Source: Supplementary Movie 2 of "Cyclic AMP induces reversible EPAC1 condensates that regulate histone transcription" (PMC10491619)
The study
The authors ask what EPAC1, a protein that binds the second messenger cyclic AMP (cAMP), does in the nucleus of cultured human cells. They express fluorescently tagged EPAC1 in HEK293 cells, which have little or no EPAC1 of their own, and image it while cAMP levels are changed.

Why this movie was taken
It tests how EPAC1 behaves when the stimulus is removed and given again. Live confocal imaging of HEK293 cells transfected with EPAC1-YFP (green, the only channel; it shows where the tagged EPAC1 is). Cells were pre-treated for 30 min with forskolin (FSK, 20 µM, switches on cAMP production) plus IBMX (400 µM, blocks cAMP breakdown), then rinsed, then given FSK-IBMX again. The label at top left reads FSK-IBMX in the first and last frames. Single panel, 8 frames; no nuclear marker. Frame interval and scale are not given for the movie.

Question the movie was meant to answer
Does the distribution of EPAC1-YFP, in the nucleus and elsewhere in the cell, depend on whether the cAMP-raising drugs are present, and is its response the same each time?

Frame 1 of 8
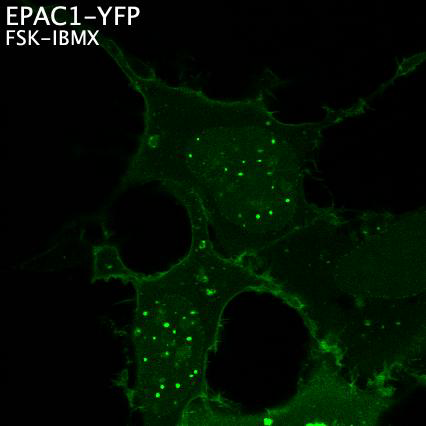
These HEK293 cells are in a high-cAMP state. Forskolin drives adenylyl cyclase to make cAMP while IBMX blocks the phosphodiesterases that degrade it, so the tagged EPAC1 should be largely cAMP-bound. EPAC1 is an exchange factor that activates the small GTPase Rap1. At rest its regulatory half covers the catalytic site, and cAMP binding opens it. In other work, the open form binds the plasma membrane through its DEP domain, while resting EPAC1 sits in the cytosol and at the nuclear envelope [PMC5093460].

After 30 min of drug, EPAC1-YFP lines the plasma membrane and its fine protrusions. The cytoplasm looks depleted: in the upper cell and its right neighbour a smooth oval, probably the nucleus, is about 1.7 times brighter than the cytoplasm around it. EPAC1 also gathers in a dozen or more compact, roundish puncta in each of two cells. In the upper cell most lie within the oval; in the lower cell the nuclear outline is less certain without a marker. Irregular or ring-like bodies outside these areas are probably vesicles or membrane folds. The right neighbour's oval is nearly spot-free, so cytoplasmic depletion does not guarantee punctum formation.

Removing and restoring the drugs will test whether these pools need sustained cAMP. This frame alone cannot show that the drugs created them.

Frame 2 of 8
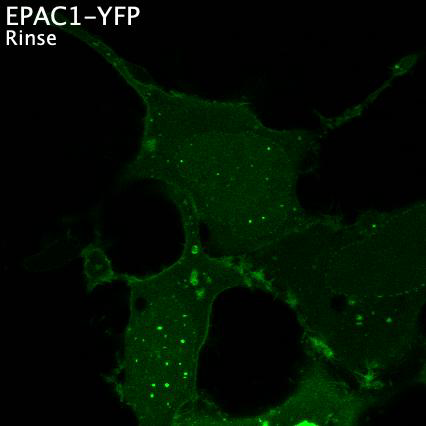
With the drugs rinsed out, EPAC1 is leaving its high-cAMP sites. Phosphodiesterases, freed from IBMX, are probably degrading cAMP while forskolin-driven synthesis fades, letting EPAC1 lose cAMP and close. The plasma membrane line weakens, most visibly along the upper cell, while the cytoplasm brightens in both main cells and in the right neighbour. The upper cell's nuclear oval changes much less, so its contrast with the cytoplasm shrinks. This suggests that EPAC1 returns from the membrane mainly to the cytosol.

The upper cell's nuclear puncta become fewer, smaller and dimmer, from about sixteen to about seven. Several survivors in both cells keep the same relative arrangement, including a pair low in the upper nucleus, so they seem to be shrinking in place, as reversible assemblies would. A focus shift could also dim them, but would less easily explain the brighter cytoplasm. The lower cell retains more puncta, so it may be losing cAMP or disassembling more slowly.

The large vesicle-like bodies and cell–cell contact clusters are still present, so these pools do not empty as quickly. In the right neighbour, a dotted nuclear rim emerges clearly, consistent with closed EPAC1 returning to the nuclear envelope.

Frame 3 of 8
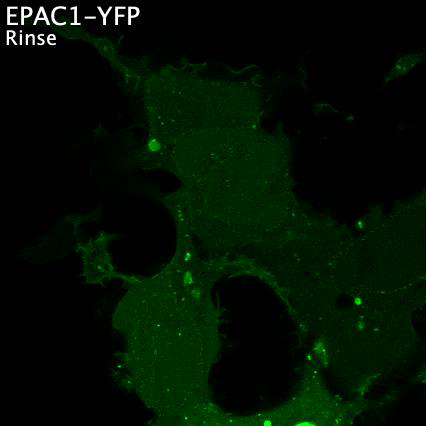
The rinse has now dissolved nearly all the EPAC1 puncta in both cells, so keeping them together appears to need sustained cAMP. The upper cell's nuclear region is almost clear. The lower cell, slower at first, has caught up: only two or so dim specks remain, at the sites of earlier bright puncta. EPAC1-YFP has also left the lower cell's continuous membrane line while the cell interior looks brighter and more even, as expected if closed EPAC1 becomes soluble. In the right neighbour, which had almost no puncta to lose, the cytoplasm now matches the nucleus, so the cytosolic pool refills whether or not a cell made puncta.

The right neighbour's dotted nuclear rim stays distinct, which argues against a large focus change. Its prominence as cAMP falls fits closed EPAC1 docking at the nuclear envelope, where resting EPAC1 is found in other cells [PMC5093460].

The cells are also changing shape. The upper cell pushes out wavy membrane folds, and the lower cell bulges outward and shows fine protrusions, probably as actin and contractility readjust to falling cAMP. The vesicle-like bodies persist, but the cell–cell contact clusters have thinned and rearranged, so that pool may also respond to cAMP, or change with the cell edges.

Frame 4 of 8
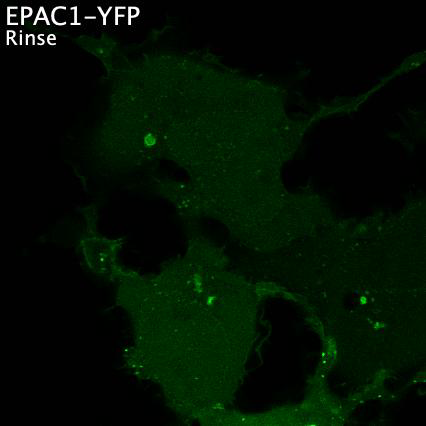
EPAC1 has settled into its low-cAMP state. The lower cell's last central specks are no longer visible, no comparable cluster of puncta has returned in the upper cell, and EPAC1-YFP is so evenly spread in both that their nuclei barely stand out. Closed EPAC1 is probably mostly soluble, no longer held in puncta or along a continuous membrane line, although folds and contact edges keep some signal.

The cells are still remodelling. The upper cell spreads outward along its upper and left margins, while the lower cell broadens and advances a ragged lobe toward it as the narrow bridge beside them is lost. The area covered by cells in the field grows by about a tenth. This fits actin-driven spreading after cAMP falls, but ordinary motility could contribute. The remaining bright bodies shift and change shape, and the large one in the upper cell shows a ring, as expected for a vesicle with EPAC1 at its surface.

The right neighbour's dotted nuclear rim weakens and is lost from view along part of the nucleus, but its lower arc remains clear. EPAC1 therefore still occupies the nuclear envelope; a small tilt or focus change could hide the rest.

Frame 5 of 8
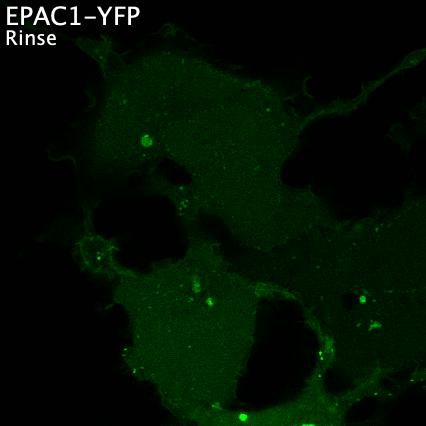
EPAC1 is holding its low-cAMP distribution. No nuclear puncta re-form in either main cell, and EPAC1-YFP stays evenly spread, with no continuous membrane line returning. Disassembly was nearly complete early in the rinse and now appears to have reached a plateau, as expected if phosphodiesterases keep cAMP low and most EPAC1 stays closed and soluble. The cells have changed so little since the previous frame that a short interval between the two could also explain part of this stability. Either way, the second drug addition starts from an almost punctum-free state.

The cell surface remains active, but spreading has stopped for now: the area covered by the cells is unchanged. The lower cell loses the loose, wavy membrane threads along its inner edge, which becomes smoother, probably because the folds retracted or merged with the advancing margin, while the upper cell's fine protrusions keep rearranging. The right neighbour keeps part of its dotted nuclear rim.

The vesicle-like bodies persist in nearly the same places. A very bright body in the cell below comes back into view near the contact; a similar one was there early in the rinse, so it is probably a vesicle moving through the imaged area and not renewed cAMP signalling.

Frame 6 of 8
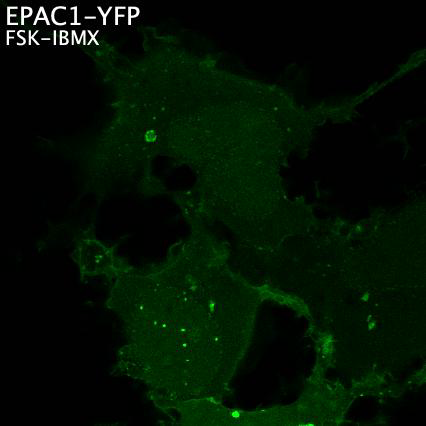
Restoring forskolin and IBMX is driving EPAC1 back toward its high-cAMP sites. In the lower cell, about half a dozen compact puncta have appeared in the central region that was almost clear during the rinse, probably within the nucleus. Renewed cAMP binding probably opens EPAC1 and lets it assemble again. EPAC1-YFP also lines this cell's inner edge and its contact with the cell below. Its outer cytoplasm dims by about a quarter while the central region stays as bright as before, so the membrane is probably supplied from the cytosol and the puncta from a separate nuclear pool.

The upper cell has also begun to respond: its cytoplasm dims so that the nuclear oval stands out again, and its margin sharpens in places. It has no comparable nuclear cluster yet, so cytosolic redistribution can begin before puncta appear. The lower cell lost its puncta later and regains them first, so its assemblies may be favoured by more EPAC1 or higher cAMP; it is the brighter of the two.

The margins become more folded, as expected if cAMP again alters actin, but the cells have not yet drawn in. The puncta are fewer than at the start, so recovery is still partial.

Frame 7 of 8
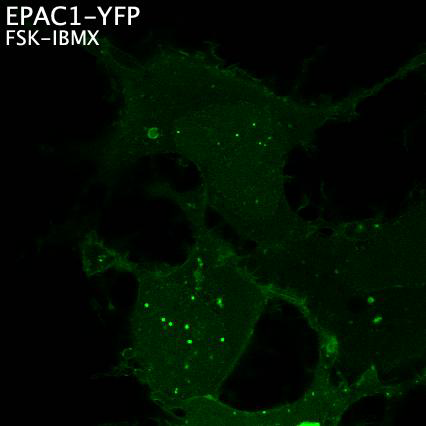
The second high-cAMP response now includes puncta in both main cells. In the lower cell, EPAC1's new assemblies are mostly growing: six puncta from the previous frame keep their relative arrangement but become larger and brighter, and a few new ones appear lower in the cell. The growing puncta probably recruit more open EPAC1 onto sites already seeded, and their shared shift suggests they are held in one moving structure, probably the nucleus.

The upper cell's puncta were delayed, not absent. Seven or eight small ones now appear in or at the edge of its nuclear oval, after its cytoplasm had already begun to empty, perhaps because nuclear cAMP or EPAC1 concentration took longer to reach an assembly threshold. Focus could contribute, but would less easily explain the same direction of change in both cells. The cytoplasm dims further in both, and in the right neighbour, which still forms no comparable nuclear cluster.

Both main cells also reverse some of their earlier spreading. The lower cell's outer margin retracts, the gaps beside both cells enlarge, and the upper edge grows short spikes, probably as renewed cAMP signalling weakens adhesion or reorganises actin.

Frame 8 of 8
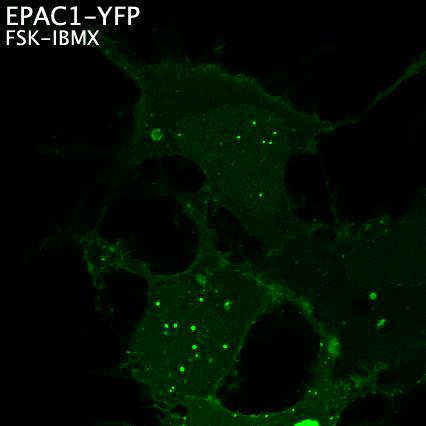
EPAC1 is still assembling under the second cAMP rise, now mostly by enlarging existing puncta. In the lower cell, a dim low spot becomes one of its brightest and a few small ones join; the upper cell's handful persists and brightens. The established puncta grow without neighbours disappearing, which fits continued recruitment of open EPAC1 onto seeded sites better than fusion. The plasma membrane signal also recovers, with a clear line along the upper cell's left margin and the lower cell's inner edge.

Most of the lower cell's puncta shift as if the group had turned clockwise by several degrees, supporting attachment to a rotating nucleus. The uppermost one fits this pattern least well, so some may also move independently.

The upper cell's left margin pulls inward and its right-hand process thins, while the lower cell's flank becomes more concave. Retraction therefore continues, probably through reduced adhesion or altered actin.

The movie supports a reversible, repeatable, drug-dependent response, but not an identical one: puncta return at different times in the two cells, and puncta and membrane lining remain less extensive than initially. Incomplete recovery time or desensitisation could explain this; bleaching is a weaker explanation, because total EPAC1-YFP signal in the field has fallen by less than a tenth since the start. The new arrangement does not match the original one better than chance, so reuse of the original sites remains unproven.

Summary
Forskolin-driven cAMP synthesis and IBMX-blocked breakdown should keep EPAC1 cAMP-bound and open, ready to activate Rap1. After 30 min of drug (frame 1), EPAC1-YFP lined the plasma membrane, the cytoplasm was depleted relative to the nuclear ovals, and a dozen or more compact puncta, probably nuclear, filled each of two cells. During the rinse (frames 2–5), cAMP presumably fell and EPAC1 closed. The puncta shrank in place, first in the upper cell, and were nearly gone by frame 3. The continuous membrane line was lost, the cytoplasm refilled until nuclei barely stood out, a dotted nuclear rim became clear in the right neighbour, and the cells spread. This state held through frame 5. When the drugs returned (frame 6), the cytoplasm emptied again in both main cells; the lower cell re-formed puncta at once, the upper cell only in frame 7. By frame 8 puncta had grown in both cells and the margins were retracting. The frame interval is unknown, so only the order of events is established, not rates.

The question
The movie answers most of it. EPAC1-YFP distribution follows the drugs: puncta, membrane lining and cytoplasmic depletion are present in frame 1, largely lost in frames 3–5 and returning in frames 6–8. A companion movie supplies the missing untreated state: EPAC1-YFP is then even across nucleus and cytoplasm, with a dotted nuclear rim and no comparable puncta, and the same drugs produce the membrane line, a roughly twofold nucleus-to-cytoplasm contrast and nuclear puncta. The response is therefore reversible and repeatable in kind, but not identical. By frame 8 the upper cell has six or seven clear puncta against about sixteen at first, membrane lining is weaker than in frame 1, and the two cells differ in timing. The second exposure may be shorter than 30 min, or the cells may be desensitised; bleaching is a weaker explanation, since the field lost less than a tenth of its signal. There are only two punctum-forming cells to follow, no cAMP readout and no nuclear marker, so nuclear location is probable rather than proven.

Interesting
1. Cells spread during the rinse and retract only after the drugs return and EPAC1 has begun to move. cAMP may be reorganising actin or adhesion, through EPAC1–Rap1 or PKA. In the companion movie a cell also draws in its process under the drugs. I am fairly sure of the shape change and unsure of the cause; ordinary motility or solution exchange could contribute. Test with untransfected cells, mock rinses, and PKA or Rap1 inhibition.

2. EPAC1 appears to make two separable responses. Cytoplasmic depletion and refilling occurs in both main cells and the right neighbour, but puncta form only in the two brighter of these three: the brightest loses them last and regains them first, and the dimmest shows no comparable nuclear cluster. Assembly may need a threshold of open nuclear EPAC1, as condensates do, while membrane binding does not. I have moderate confidence in the pattern, from three cells, and low confidence in the mechanism. Other work in HEK293 cells reports that R279E, which blocks cAMP binding, prevents cAMP-induced EPAC1 nuclear condensates, although heat shock still makes them [PMC11335207]. Test by relating punctum number to expression and to a nuclear cAMP sensor in each cell, with FRAP for exchange.

3. Between frames 7 and 8 most of the lower cell's puncta shift together, as if anchored in a rotating nucleus, and growth continues at seeded sites. The new pattern does not match the frame 1 pattern better than chance, so puncta may seed at new places in each round. Confidence is low to moderate, because one optical plane misses puncta above and below. Test with a DNA or nuclear-body marker, z-stacks and repeated drug cycles, asking whether the same sites are reused.

